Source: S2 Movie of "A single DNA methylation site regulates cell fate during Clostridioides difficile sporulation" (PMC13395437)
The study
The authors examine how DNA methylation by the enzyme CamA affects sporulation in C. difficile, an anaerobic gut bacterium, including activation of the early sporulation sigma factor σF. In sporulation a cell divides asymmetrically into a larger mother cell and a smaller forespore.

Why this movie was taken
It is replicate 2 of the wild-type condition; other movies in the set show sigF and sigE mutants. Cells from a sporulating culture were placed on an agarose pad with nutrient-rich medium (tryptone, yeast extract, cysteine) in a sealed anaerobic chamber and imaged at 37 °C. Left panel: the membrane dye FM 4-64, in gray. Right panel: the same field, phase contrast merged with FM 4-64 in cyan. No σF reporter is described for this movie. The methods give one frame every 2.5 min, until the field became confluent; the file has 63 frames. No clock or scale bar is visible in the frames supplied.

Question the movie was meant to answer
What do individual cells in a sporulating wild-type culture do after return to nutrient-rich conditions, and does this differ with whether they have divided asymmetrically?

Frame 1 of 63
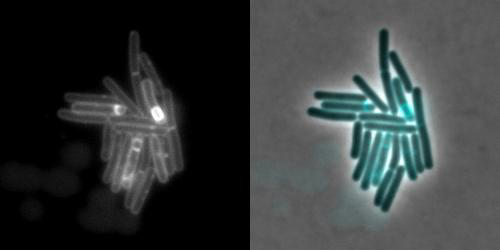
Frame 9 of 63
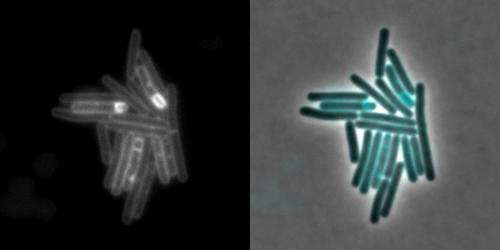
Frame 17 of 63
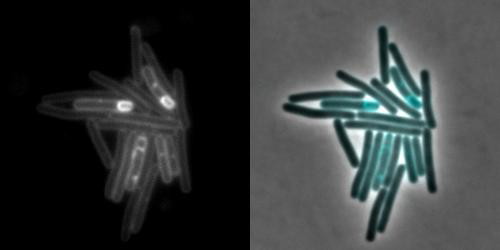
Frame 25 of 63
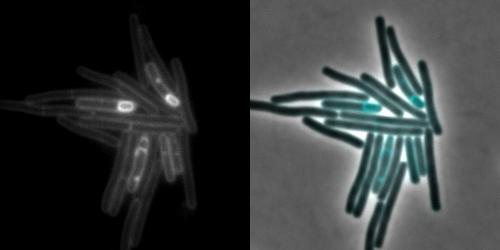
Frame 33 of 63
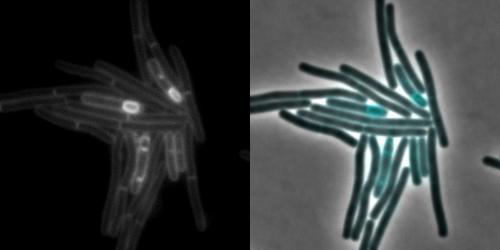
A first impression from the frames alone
A wild-type cell keeps a polar compartment but neither engulfs it nor returns to growth. The cell has closely spaced crossbands near one pole at the start. It keeps a small polar ring with a flat band for about 155 min, stays almost the same length, and never shows membrane spreading or a pale forespore. Late in the movie this pole also looks narrower than the rest of the cell (about frames 47-63). If the band is a polar septum, growth arrest and continued sporulation have come apart in one wild-type cell: it is held out of growth although later morphogenesis fails. Sporadic failure of sigma F or sigma E activation is one possible cause, and a damaged cell is another. The paired bands could be two nearby septa, but the resolution does not settle this.

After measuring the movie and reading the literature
Two wild-type cells stall partway through spore formation
In each of the two wild-type movies, one bacterium that had walled off a small end compartment neither resumed division nor enclosed that compartment in about 2.5 hours, although the paper's figure shows both only as cells that do not resume growth.

What matters most is what cannot be tested here. This movie has no sigma-factor reporter, DNA stain or viability probe, so the reason for the stall is unknown, and two cells cannot give a frequency.

Sporulating bacteria first build a wall near one pole; the mother cell then swallows the small compartment. The first reader pointed to a wild-type cell that seemed to stop between these steps. The basic observation holds. Its polar ring and flat band keep their place for all 63 frames: the two polar peaks are 9.5 px apart at the start and 11.25 px at the end, and band to far-end spot grows by 7%. Total length may rise somewhat, but the lower end is hidden early. The reported late narrowing is not a clear new event.

I followed four wild-type cells with a visible open polar septum in the two movies. Two were already cup-shaped at frame 1 and both closed, by about frames 17-20. Two were flat or shallow and neither closed nor divided: the target, and an isolated cell in S1. The S1 cell is a partial match, because its septum brightens and curves and the cell lengthens by about 24%; slow engulfment fits it better. No flat-septum cell was seen to complete engulfment, so normal timing from that stage is not controlled.

Both sigE mutant movies hold persistent septate cells that look similar. A bright patch at the target's far end first suggested a two-ended, sigE-like cell, but similar patches occur in an engulfed cell and a resting neighbour, which weakens that link. Two nearby cells without polar compartments also fail to grow, and the target is pale in phase early on. Damage or dormancy is therefore a serious rival. Another possibility is that nutrient return halts cells that have not yet begun engulfment.

S12 Fig shows this very cell: lower arrows in both wild-type rows mark the two stalled cells as not resuming growth. The text takes this experiment as evidence that sigma-F commits cells to completing sporulation. The passages read do not mention that two of the four arrowed cells did not complete engulfment.

The nearest outside paper, PMC3789829, already describes the block in sigF and sigE mutants and incomplete reporter activity in newly divided wild-type cells. Wild-type abortion after polar division is known in B. subtilis, with regrowth. This is a new case of a known kind. Its use is a narrow caution: in these two cells, not regrowing was not the same as finishing a spore.

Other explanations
1. Damaged, dead or dormant cell with an old septum, about 35%. For: early pale phase, strong dye signal, two other non-growing neighbours. Against: no lysis in 155 min, phase later similar to a neighbour, internal landmarks spread by 7%. Strong dye signal is also expected in any cell that does not grow.
2. Slow engulfment cut off by the end of the movie, about 12% for the target. For: the S1 cell's septum brightens and curves. Against: the target's band never curves. This is the leading reading for the S1 cell.
3. Septum without sigma-F, about 5%. Against: the paper reports that sigF- septate cells rapidly regrow. I did not count this myself.
4. Fold or overlapping neighbour, about 3%. Against: the bands keep their place in the cell through large rearrangements.

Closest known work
PMC13395437 (source, passages and figures opened): same cell, same non-growth; its missing engulfment is not discussed in the passages read.
PMC3789829 (passages opened), nearest outside paper: C. difficile sigF and sigE mutants block at asymmetric division, with disporic forms and occasional multiple close septa; wild-type snapshots show flat-septum cells, with a sigma-F reporter on in 66% and a sigma-E-dependent reporter in 89% of cells at that stage. Same morphology and incomplete reporter activity; differs in using fixed time points.
PMC12713402 and PMC10693644 (passages opened): score flat and curved septa; mutants stall at asymmetric division. Not followed after return to nutrients.
PMC6221140 (passages opened): spoIID and spoIIP mutants arrest soon after septation, a different possible cause.
PMC5104909 (passages opened): wild-type B. subtilis aborts after asymmetric division and cells can regrow; it cites Narula 2012 (not found) for sigma-F-active cells that fail to activate sigma-E. Differs: no regrowth here.
Left as new: following two live wild-type C. difficile cells that neither divide nor close the compartment after nutrient return.

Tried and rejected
Late pole narrowing as a new event. Far-end patch as evidence of a second septum: similar patches occur in other cells. Phase as a viability test: crowding and panel shift. Cyan overlay as a second membrane measurement: compression too coarse. Outer polar band as second septum or pole cap: not resolvable. Automated length of the engulfing control: axis misregistered after frame 25, shape used only. Full count of polar septa in S1 and regrowth counts in sigF-: too crowded for a reliable count.

